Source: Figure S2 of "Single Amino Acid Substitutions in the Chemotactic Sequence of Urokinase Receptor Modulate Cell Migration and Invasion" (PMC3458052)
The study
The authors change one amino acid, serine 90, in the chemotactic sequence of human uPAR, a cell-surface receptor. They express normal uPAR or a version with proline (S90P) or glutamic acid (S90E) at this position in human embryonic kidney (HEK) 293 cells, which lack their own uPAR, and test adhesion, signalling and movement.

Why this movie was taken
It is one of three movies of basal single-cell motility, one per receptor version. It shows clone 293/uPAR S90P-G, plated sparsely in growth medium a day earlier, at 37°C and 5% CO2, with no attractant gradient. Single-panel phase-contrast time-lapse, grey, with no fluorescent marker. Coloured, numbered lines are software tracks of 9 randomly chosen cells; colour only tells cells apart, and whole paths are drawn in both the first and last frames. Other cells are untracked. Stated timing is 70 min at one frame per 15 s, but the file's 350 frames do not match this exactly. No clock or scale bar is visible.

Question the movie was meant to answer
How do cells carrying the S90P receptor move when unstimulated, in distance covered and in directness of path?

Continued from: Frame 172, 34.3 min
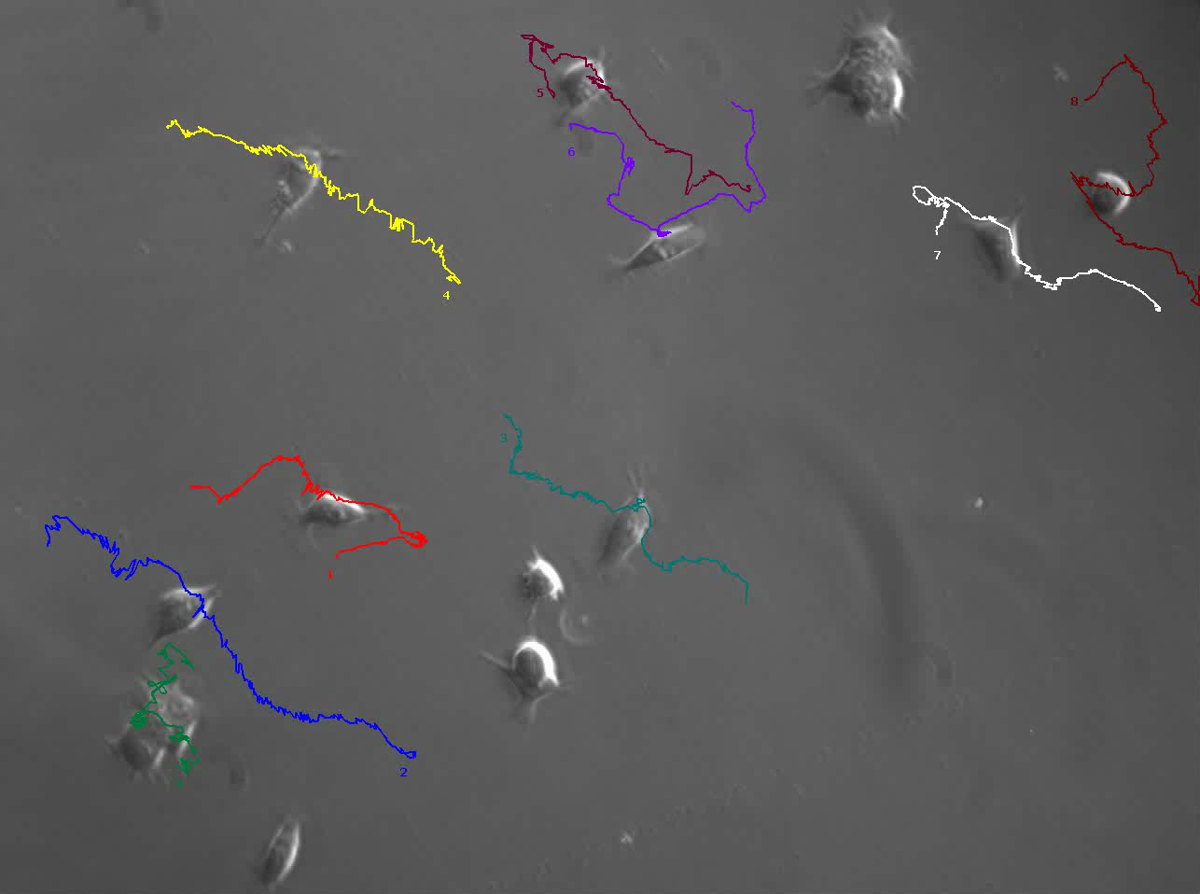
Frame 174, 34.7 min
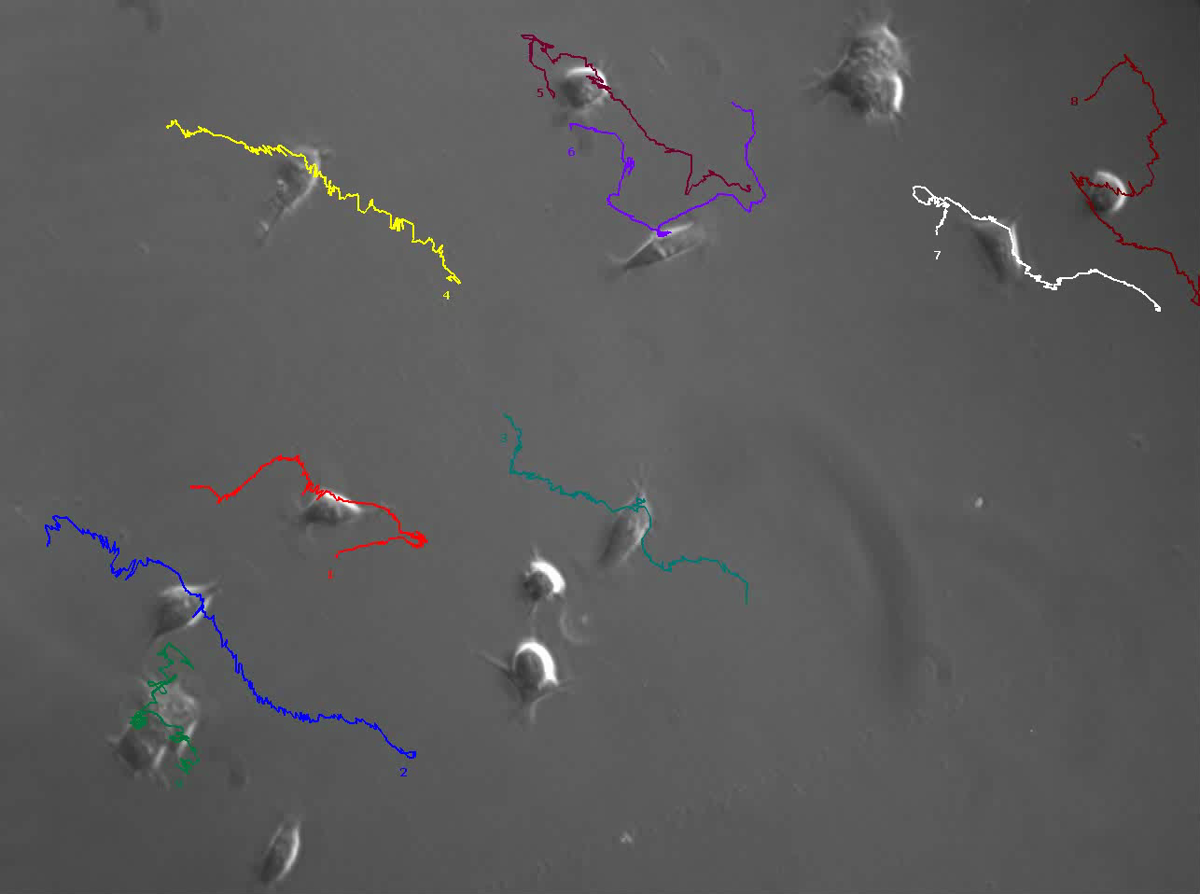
Over these roughly 25 seconds the cells hold their shapes and positions, so none completes a rear release or a clear step. That fits the pace of this system: crawling a body width takes minutes, and even quick tail retractions need a good part of a minute. The front processes and tails of cells 3 and 6 stay extended, probably because their adhesions still balance the actomyosin pull, and cell 1 stays compact with only a remnant of its tail.

Cell 4's lower process stays out and unchanged. The small knob that comes to lie on it is a free particle: it starts clear of the cell, reaches the tip of the process and then lies a little nearer the body, moving too fast and too steadily for a bleb or ruffle. The passing haze over cell 4 is out of focus and not a cell response either.

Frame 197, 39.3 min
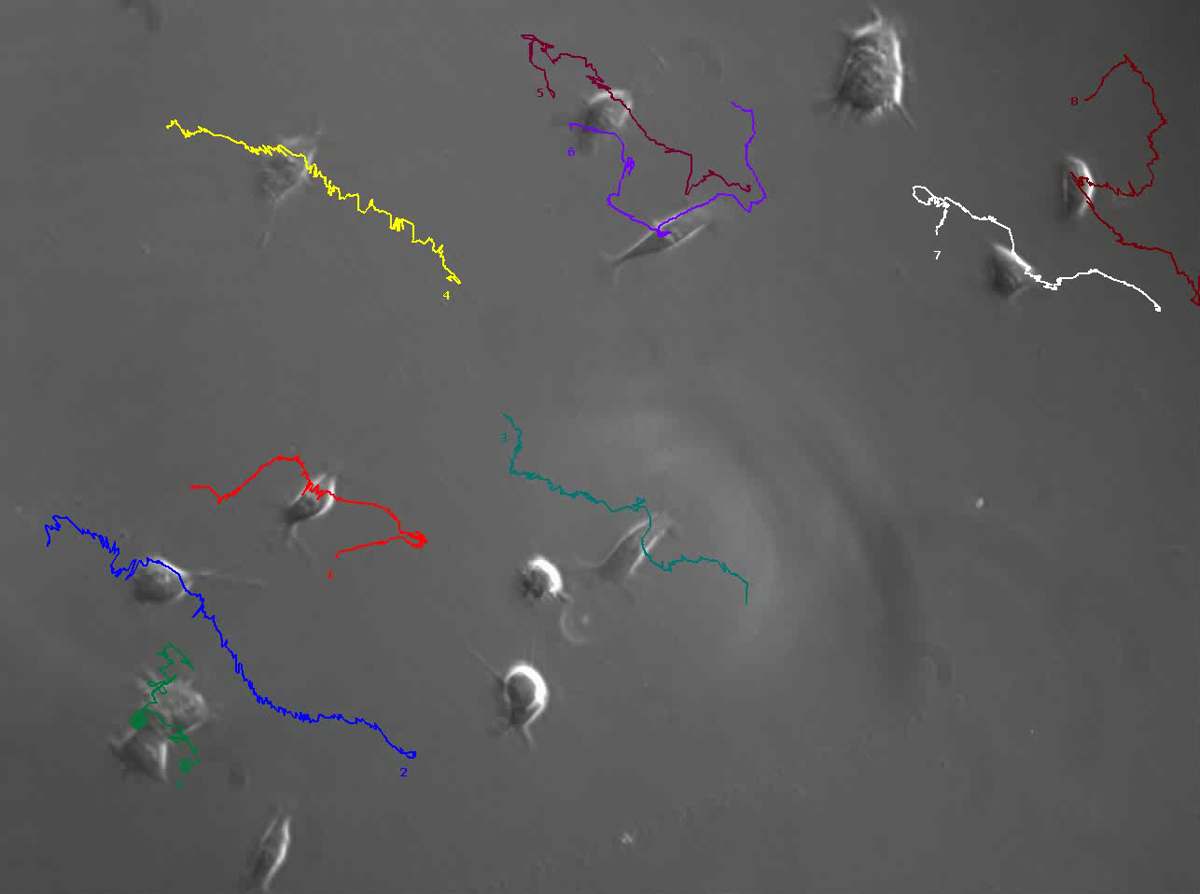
Several cells start a new crawling cycle, re-forming fronts and tails. Cell 2's body advances along its route while one corner stays held and draws out into a long, thin tail, clear by about 37.7 min and still attached at the end. Tail formation here thus comes from the body moving away from a persistent adhesion. Cell 1, compact after its release, moves on slowly and re-elongates late, leaving a thin process behind its new axis.

Cell 3 loses its fine upper processes early, then broadens that end toward its coming route while the opposite end stretches into a process, suggesting the front is being rebuilt. Cell 6 lengthens along its next leg with its tail still held.

Cell 7 shortens mainly after 37.7 min as its body advances, another rear release. Cell 8 changes from rounded to a flatter spindle at its sharp turn, so re-spreading may accompany reorientation. Cell 5 advances; cell 4 spreads in place.

Cell 9's two lobes look more distinct, so it may be two overlapping cells, which would qualify my single-cell reading.

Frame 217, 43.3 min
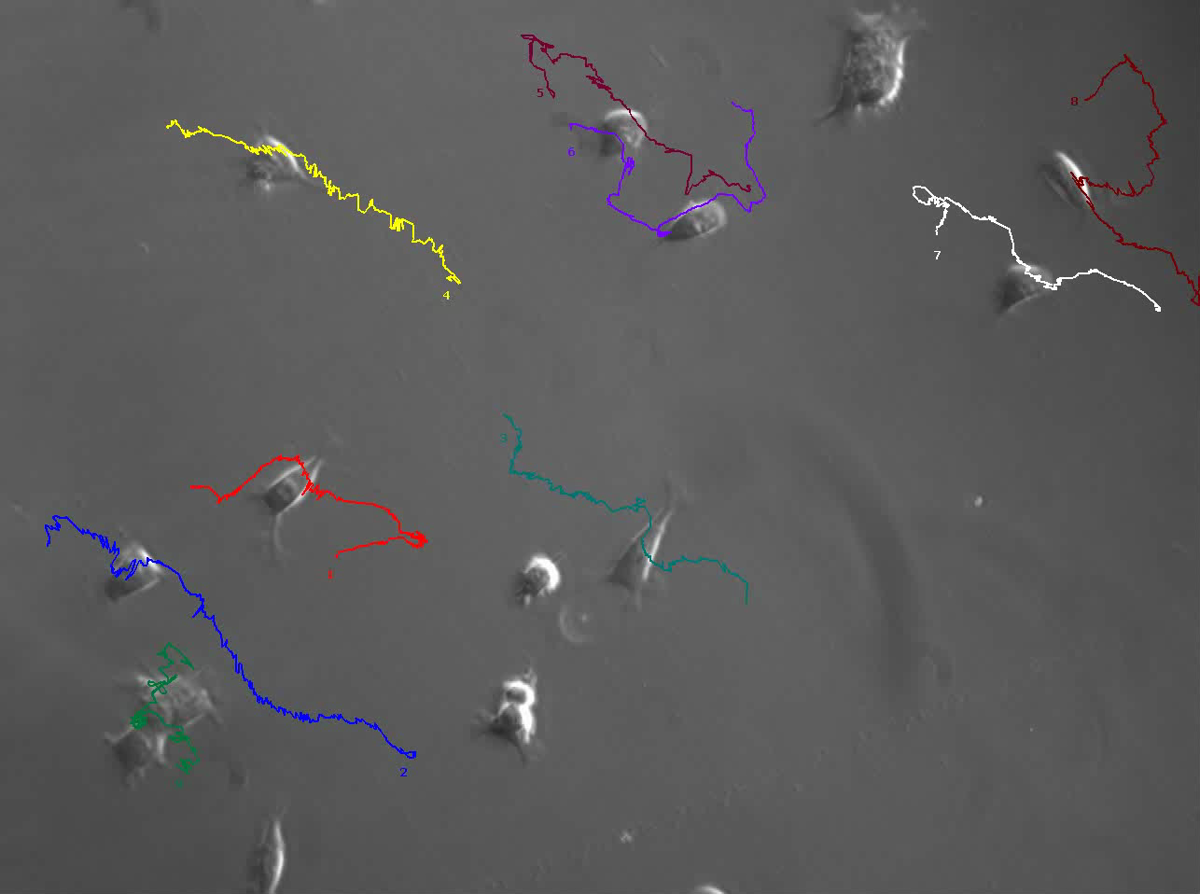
The lower of the two untracked cells below cell 3 lengthens between about 40.7 and 41.9 min, pulls in its upper fine processes, then pinches at the waist into two lobes by 43.3 min, while thin processes below still hold it to the substrate. A contracting actomyosin ring could do this, but the lobes are unequal and still joined, and the cell had been extending adherent processes rather than rounding for mitosis. A large bleb, or one end losing its grip and rounding up, is at least as likely as cytokinesis.

The migrating cells complete several rear releases. Cell 2's thin tail fades and shortens gradually, to a stub by about 42.5 min, as the body advances; cell 6's tail holds longer, then collapses mainly between 41.9 and 43.1 min, leaving a compact cell further along its route. Cell 4 draws in its lower process by about 41.5 min, drops its upper arm between 41.9 and 42.5 min and moves forward after a pause. Cell 1 advances while its lower process lengthens, probably behind a held adhesion.

Cell 3 pulls in its side process and fans out below, while its upper end thins, so that end now looks more like a tail than the front I suggested.

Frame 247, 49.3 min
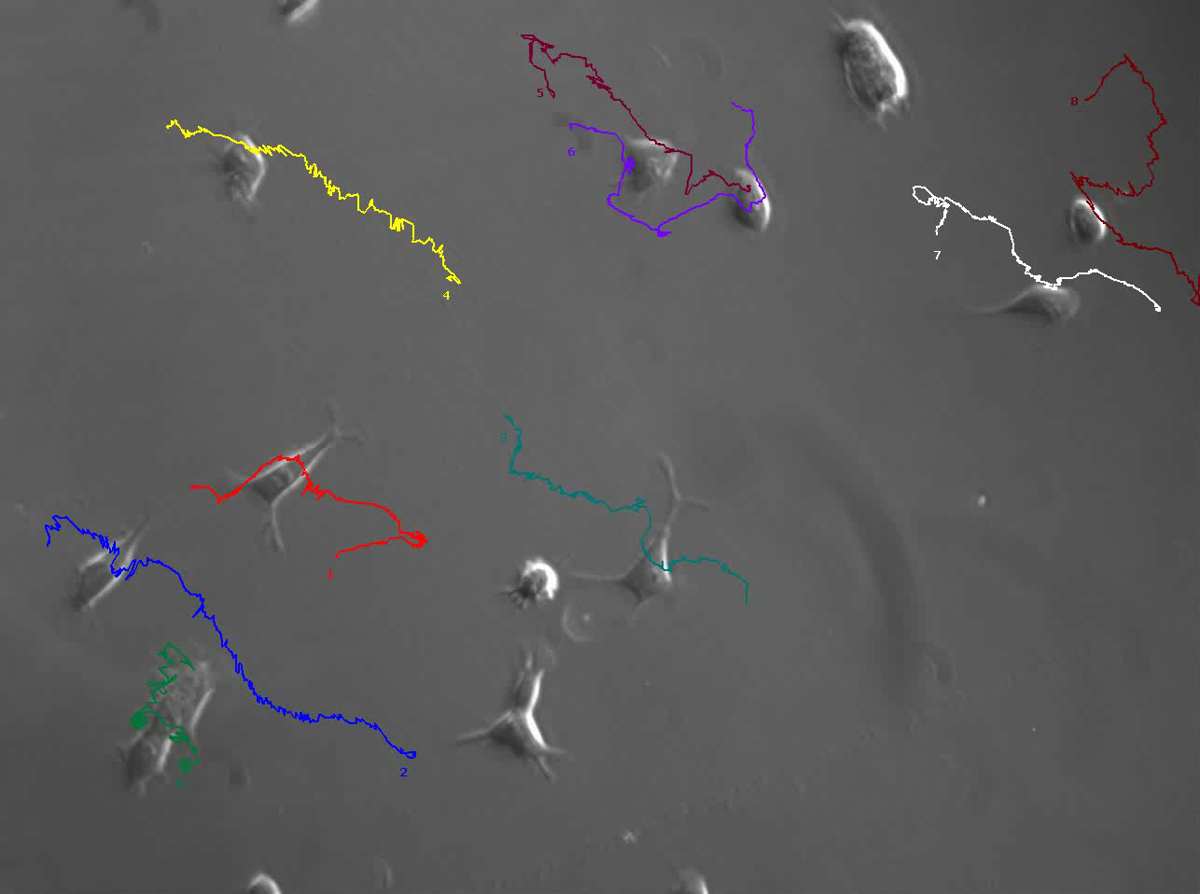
The untracked cell that pinched at the waist stays one cell and re-spreads. Its upper lobe persists to about 45.3 min, then flattens into an arm continuous with the body, and several processes extend by 49.3 min. No daughter separates, so cytokinesis looks unlikely; the lobe was probably a large bleb or a rounded part re-attaching.

Cell 7 shows how a tail forms: its body advances about half a body width along its route while the rear tip stays nearly in place until about 47.5 min, so the rear is drawn out behind, probably by a lasting adhesion. The tip then reaches further back as a thin process, so outgrowth adds to the stretching. Cell 8 is at the next step, holding a spindle until about 47.9 min, then pulling in its upper end within half a minute and gathering further along its track. Cell 6 also advances, but compact, without a long tail.

Cells 1 and 3 grow forked processes away from their coming routes, probably exploratory actin protrusions. Cell 3 also sends a thin process toward the rounded neighbour; contact is uncertain. Cells 4 and 5 move on, cell 2 stretches into a long spindle with little travel, and cell 9 narrows in place.

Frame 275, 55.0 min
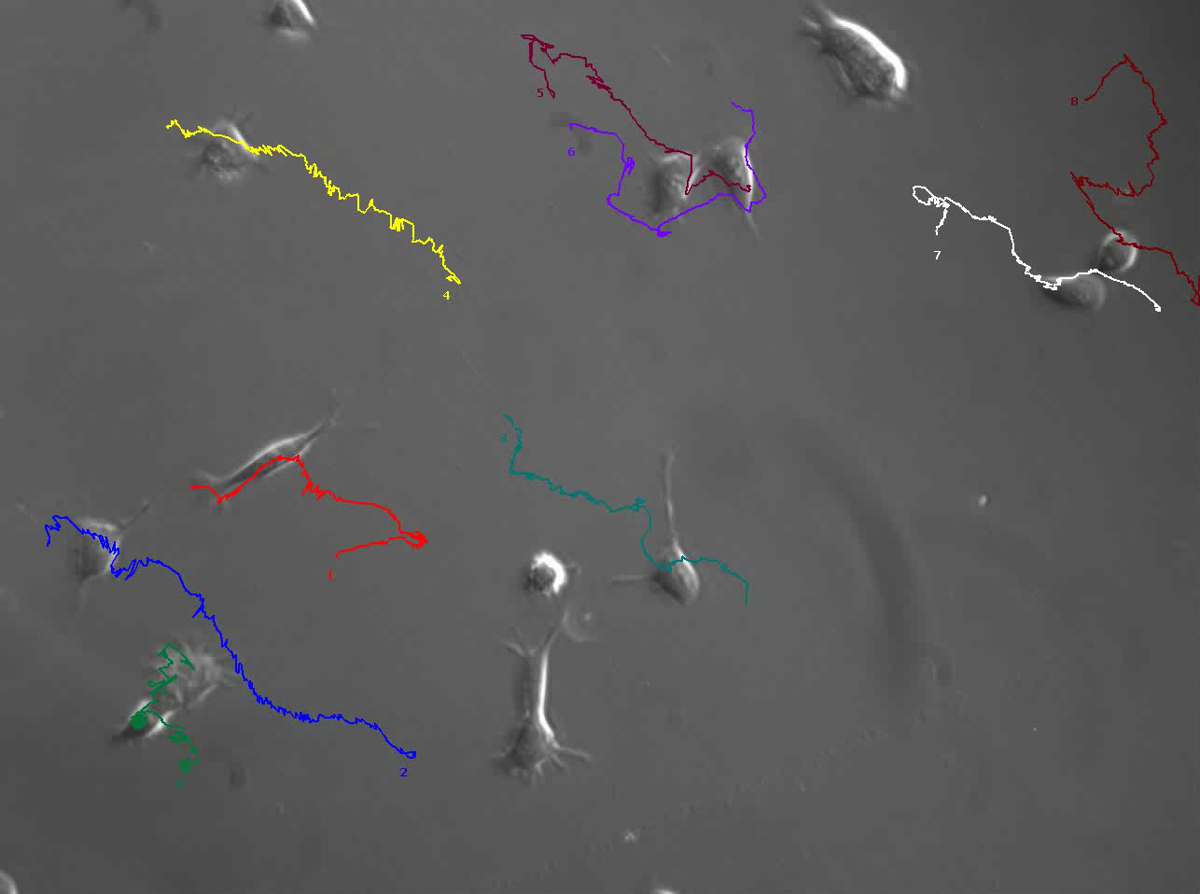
Rear release dominates again and turns several stretched cells into compact, advancing ones. Cell 3 drops its upper side branch by 51.1 min, leaving one straight process. Its thin process toward the rounded neighbour stays extended to 54.0 min, then pulls back by 55.0 min as the body rounds and advances the other way. These now act as trailing anchors more than the exploratory protrusions I suggested, and any contact with the neighbour did not last.

Cell 1 withdraws most of its lower process by about 50 min and the last stub by 52 min, becoming a spindle lined up with its coming route, so losing a competing end probably sharpens polarity. Cell 7's tail collapses between 51.1 and 52.1 min, and cell 9 retracts its lower end at about the same time. Cells 2 and 4 both draw in their lower ends at about 54 to 55 min, cell 2 after a stretched pause.

Cell 6 broadens toward cell 5 until they lie side by side, and cell 8 comes up beside cell 7. Neither pair yet shows a clear contact response.

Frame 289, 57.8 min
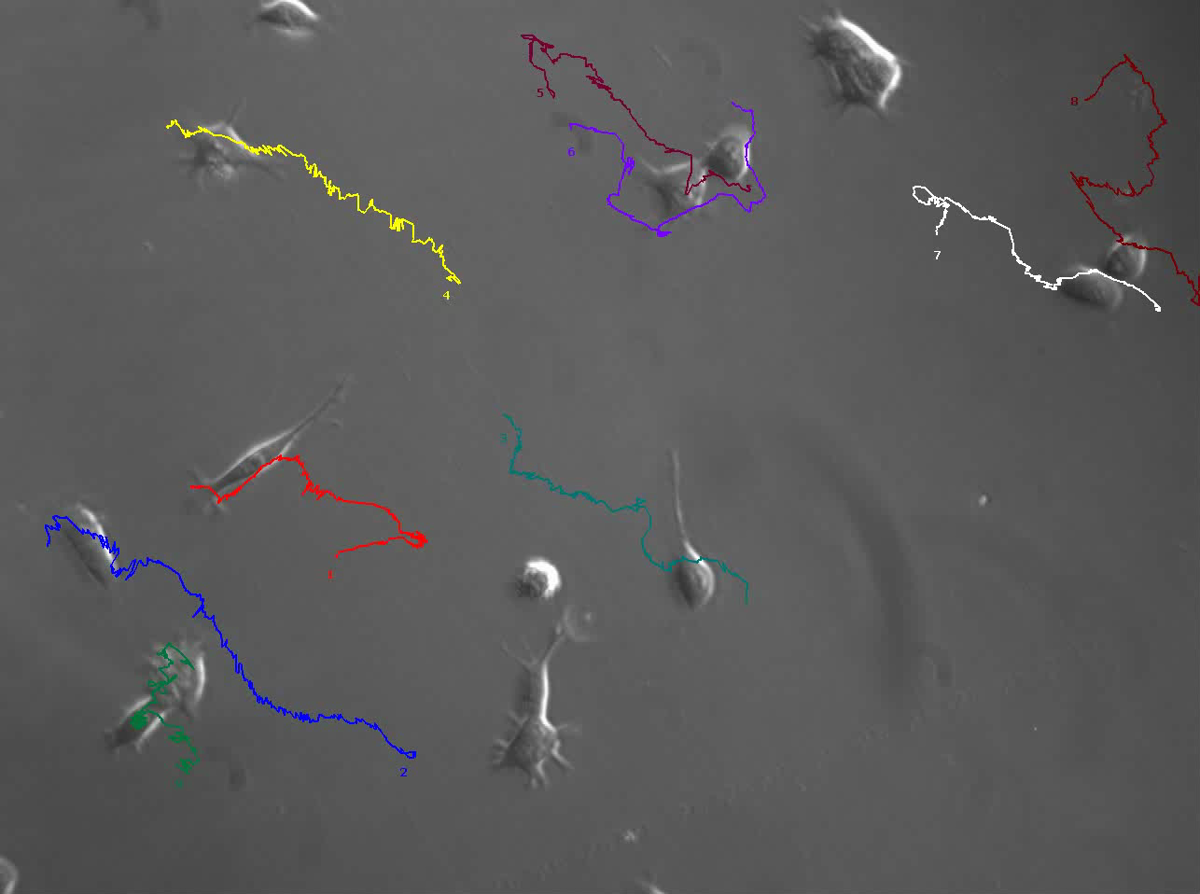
Cell 3 finishes resolving its polarity to a single front and rear. The remaining stub of its side process, only partly withdrawn in my last note, is gone by about 56.4 min. The long upper process stays held and thins as the rounded body shifts along its route. Losing one adhesion seems to leave the other as the main drag.

Cell 1 shows the opposite phase: its body creeps toward its route's end while the rear process becomes longer, straighter and less forked. The tip lies a little further out, so this is probably some outgrowth as well as stretching behind a held adhesion.

Cell 2 draws in its thin processes, mostly by 57.4 min, and becomes a smooth spindle.

Beside each other, cell 6 loses its lower tail and rounds up while cell 5 flattens into several corners; contact could contribute, but both have reshaped this way alone. Cells 7 and 8 advance side by side without visible repulsion. Cell 4 extends new spikes with little travel, and cell 9's spiky upper side smooths.

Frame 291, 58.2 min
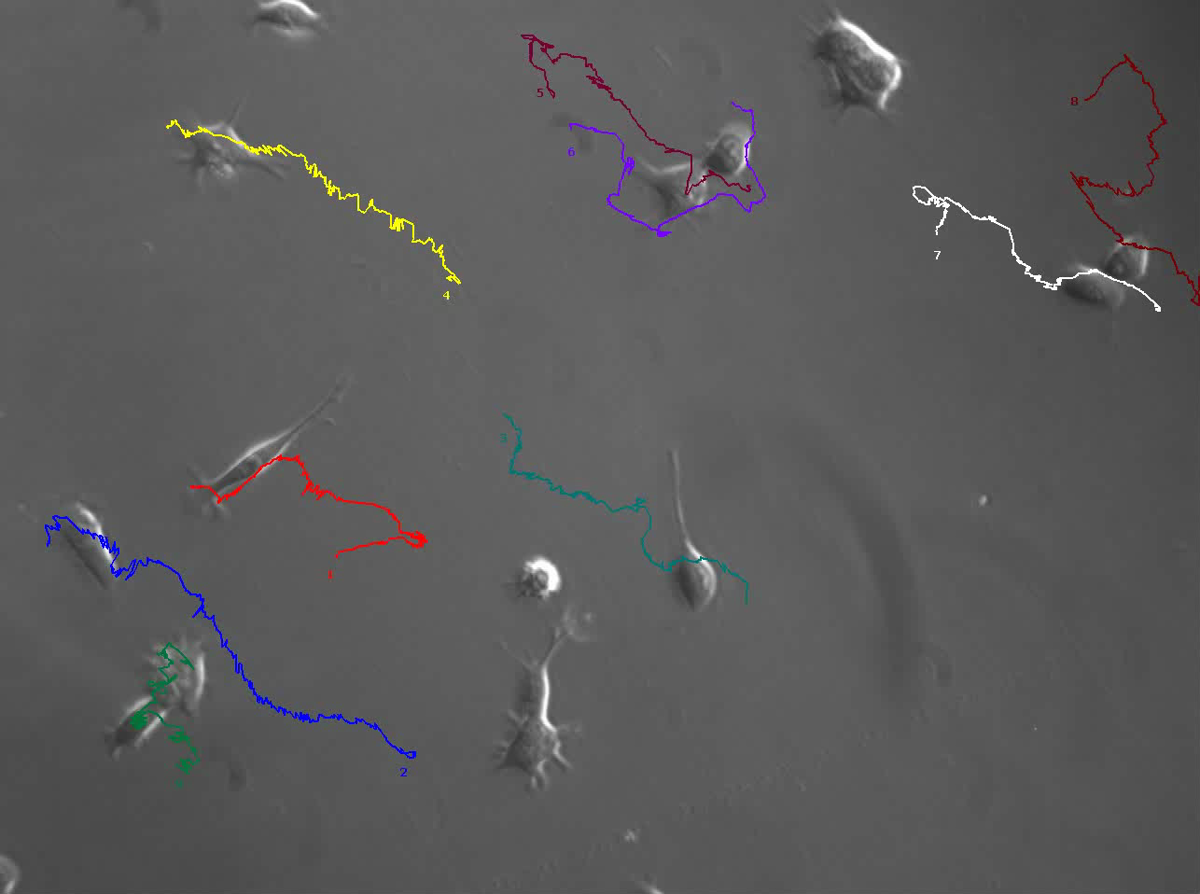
The cells hold their shapes and positions over these roughly 25 seconds, so none completes a rear release or a clear step, as in the similarly short interval near 34.7 min. Cell 3 stays rounded on its straight rear process and cell 1 keeps its long tail stretched. Their adhesions are therefore still holding, probably against continued actomyosin pull, since both cells looked poised between advance and release.

At most, cell 5's outer corner away from cell 6 and cell 4's lower process look slightly longer, which could be early actin-driven extension, but the differences are too small to be sure. Cells 5 and 6 remain side by side, as do cells 7 and 8, with no visible recoil or separation. This interval is too brief to rule out a slower contact response.

